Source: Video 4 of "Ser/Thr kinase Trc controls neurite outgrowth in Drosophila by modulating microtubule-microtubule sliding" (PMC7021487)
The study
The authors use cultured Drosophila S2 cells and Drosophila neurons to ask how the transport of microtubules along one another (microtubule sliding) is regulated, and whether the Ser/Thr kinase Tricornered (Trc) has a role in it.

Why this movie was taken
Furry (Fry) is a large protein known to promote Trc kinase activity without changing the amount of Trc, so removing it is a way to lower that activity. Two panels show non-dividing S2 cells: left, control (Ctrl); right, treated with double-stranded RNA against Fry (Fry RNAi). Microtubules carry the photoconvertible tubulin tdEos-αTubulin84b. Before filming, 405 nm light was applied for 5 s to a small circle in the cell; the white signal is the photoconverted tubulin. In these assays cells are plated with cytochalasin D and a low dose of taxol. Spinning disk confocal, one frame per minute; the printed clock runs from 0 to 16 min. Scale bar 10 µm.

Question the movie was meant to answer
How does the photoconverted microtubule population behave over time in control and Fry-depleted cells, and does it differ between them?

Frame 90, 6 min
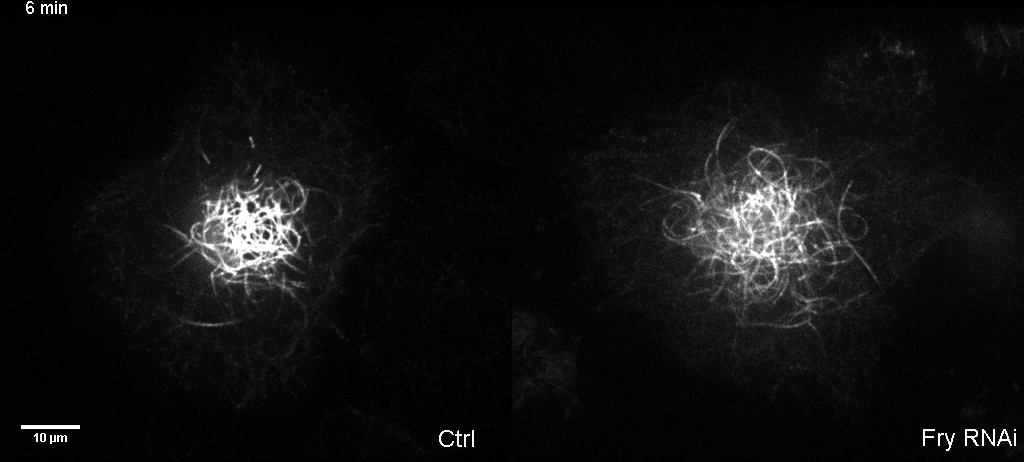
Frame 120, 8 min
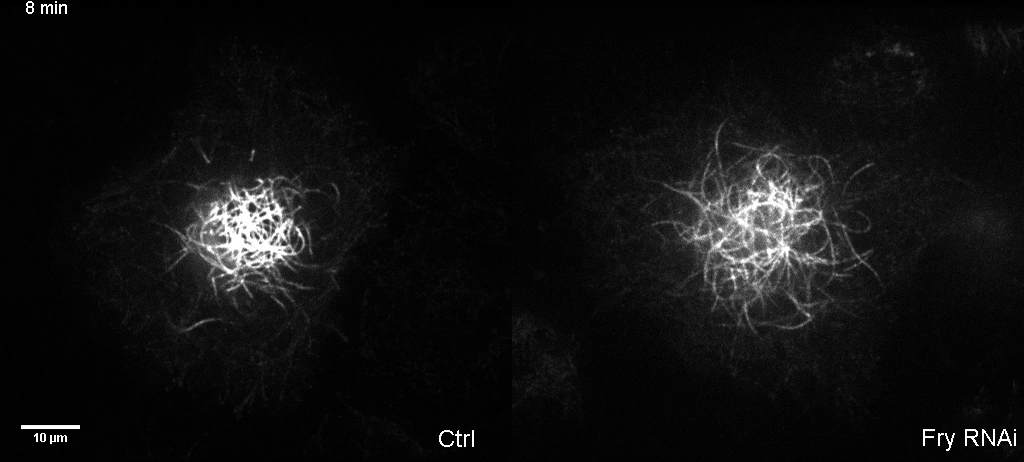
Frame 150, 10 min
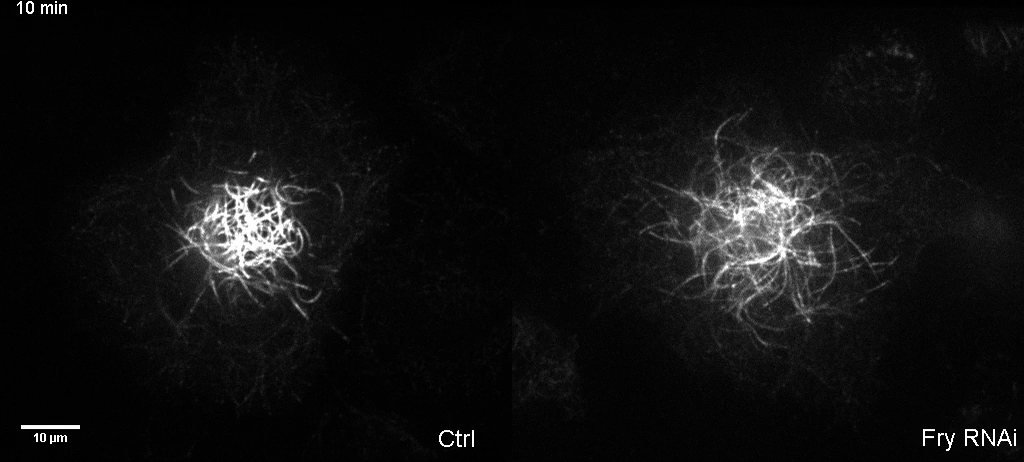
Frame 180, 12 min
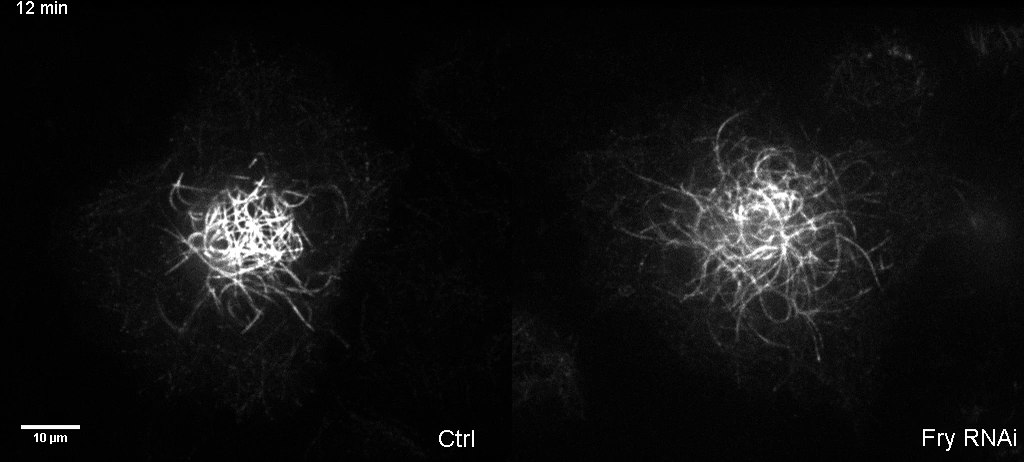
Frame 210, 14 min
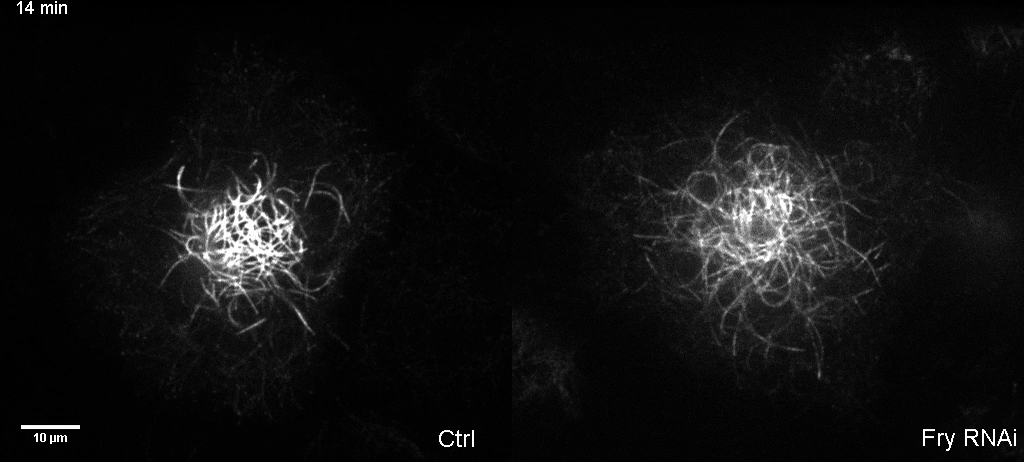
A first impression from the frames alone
One short marked piece seems to travel persistently outward, well past filaments whose tips are stalled. Frames: a short piece outside the upper right of the mesh at 8 min is about 6 to 8 µm farther out at 9 min. It is barely traceable at 10 min, and a similar short streak lies roughly 11 µm farther in the same direction at 11 min. A very faint streak may lie near there at 13 min. If these are one object, it ran at about 6 µm/min for three minutes, unlike the short bouts of other filaments. Inference: a filament freed from the mesh may move processively, so the stop-start motion would come from entanglement or attachments, not from the motor. It would also mean that cytoplasm on this side extends well beyond the mesh, which weakens the idea that the nearby long filament stopped because it reached the cell edge. Identity across one-minute gaps is uncertain.

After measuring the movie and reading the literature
One marked microtubule runs far, then stops
In one cell lacking Furry, one marked stretch of microtubule appeared to travel about 23 µm along a curved path in four minutes and then stop at the end of a faint cell arm, but pieces lying free in a control cell barely moved, so being free of the central mesh does not by itself explain the run.

First, what could not be tested: there is one Fry-depleted S2 cell, one image a minute, no membrane marker, no view of unconverted tubulin and no motor block. Cause and mechanism are therefore open.

What is seen is one run in that one cell. A short marked streak lies outside the mesh at 8 min and steps 5.7, 6.1, 6.6 and 4.9 µm per minute, then stops and falls back by 2 µm. It is 7-9 µm long throughout, carries a brighter front until 13 min, and keeps to one curved line. The same pixels are mostly dark at other times and drift is small. A detector that was not told where to look finds it again at 8-11 min. Chance linking is not excluded by that alone: shuffled images of the cell give such a chain 0.2 times on average, twice at most. I put identity at about 0.9. Faint signal links the cell body with the stopping place, so the arm probably belongs to this cell.

The interpretation is only partly supported. Two of two detached pieces followed in the control cell stayed almost in place, after one short move, so being free is not enough there. That cell has Fry, which leaves room for a difference, but a single run cannot show one. Speed does not set the run apart: one other filament in the same cell probably advanced some 9-11 µm in the first minute. 'Freed' is also unproven, since the streak may be the marked part of a longer microtubule. The arm does not argue against the edge explanation for the nearby stalled filament, as it points elsewhere.

The run does not clearly repeat: none verified in 11 cell panels of three other movies, none of them Fry-depleted; the few chains found there are at chance level or fail inspection.

The source paper reports population sliding and shows this cell at two times only; the Fry knockdown supplement and the primer table add no tracks. The nearest opened paper, from the same laboratory, shows kinesin-1 moving microtubules into S2 processes with their ends against the tip. Movement at ~140 nm/s by dynein in ovary and transient pinning in other cells are known too. What remains is one well-followed example of known transport. Fast imaging of detached pieces with and without Fry, with a membrane marker and all tubulin visible, would settle the rest.

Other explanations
1) Different objects linked by chance: about 10%. For: shuffled frames occasionally give a 3-step chain in this cell (mean 0.2, max 2); contrast dips at 10 min. Against: steady length, brighter front, one curved path. 2) Later streak in a neighbouring cell touching the arm: about 10%. Against: continuous faint signal; no membrane marker. 3) Marked part of a longer, partly unmarked microtubule or bundle still tied to the mesh: about 40%; fits everything seen, untested, and would remove the word 'freed'. It is compatible with motor transport. 4) Freed piece runs because it is no longer entangled: about 15% as general cause; 2 of 2 followed free pieces in the control cell stayed. 5) New polymer growth: about 3%; the rear end advances too. 6) Flow or whole-arm movement: about 3%; the hazy spot stays in place. 7) Dynein rather than kinesin-1: not separable here.

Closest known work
Nearest opened: PMC4739764, same laboratory: kinesin-1 slides microtubules in S2 cells and neurons, microtubule minus ends press on the tips of growing S2 processes, and photoconverted axonal microtubules slide both ways. Same: transport of microtubules into cell processes. Differs: in the passages read, no long run of one marked segment in a Fry-depleted cell. What is left as new: one example, in one cell, of about 23 µm in 4 min then a stop; no new mechanism. Also opened: PMC8896832, dynein-driven microtubule movement in fly ovary at ~140 nm/s (here ~100 nm/s), another cell type; PMC4790857, transient pinning of microtubule segments, typically under 1 min, in LLC-PK1 cells, a known route to stop-start motion; PMC7021487, population sliding. Jolly 2010, Barlan 2013 and Lu 2013 are cited in opened papers but were not opened (two guessed ids failed), so single-filament speeds already in print may well cover this.

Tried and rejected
1) Nearest-neighbour count of detached pieces: within 1 µm in the next frame 24% in control, 33% in Fry RNAi, 58% in Video 3 WT rescue. It goes against 'freed pieces in Fry RNAi keep moving' (more, not fewer, still pieces than control), but is biased and was not validated; not used. 2) Validated chain search: in the Fry cell 7 two-step chains against 1.8 on average in shuffles (max 6), control 1 against 0.7. Suggestive of more directed movement with Fry RNAi, but one cell each and chains can share pieces; not claimed. Other panels are near chance. 3) The Video 1 scale in checks was missing or wrong; the bar is 76 px = 10 µm, and with it Video 1 control and Trc RNAi gave no 3-step chain. 4) Automatic tracking of the long stalled tip was disturbed by crossing filaments after 5 min. 5) 'The arm weakens the cell-edge explanation for the nearby filament' is rejected: beyond that tip signal falls from 14.6 to 9.4 in 1.5 µm, then lies at 8-10.5 to about 5 µm and near 5 by 6-7 µm; the arm runs in another direction. The 8-10.5 shoulder leaves room for a few µm of thin cytoplasm, so the edge explanation is possible, not proven.

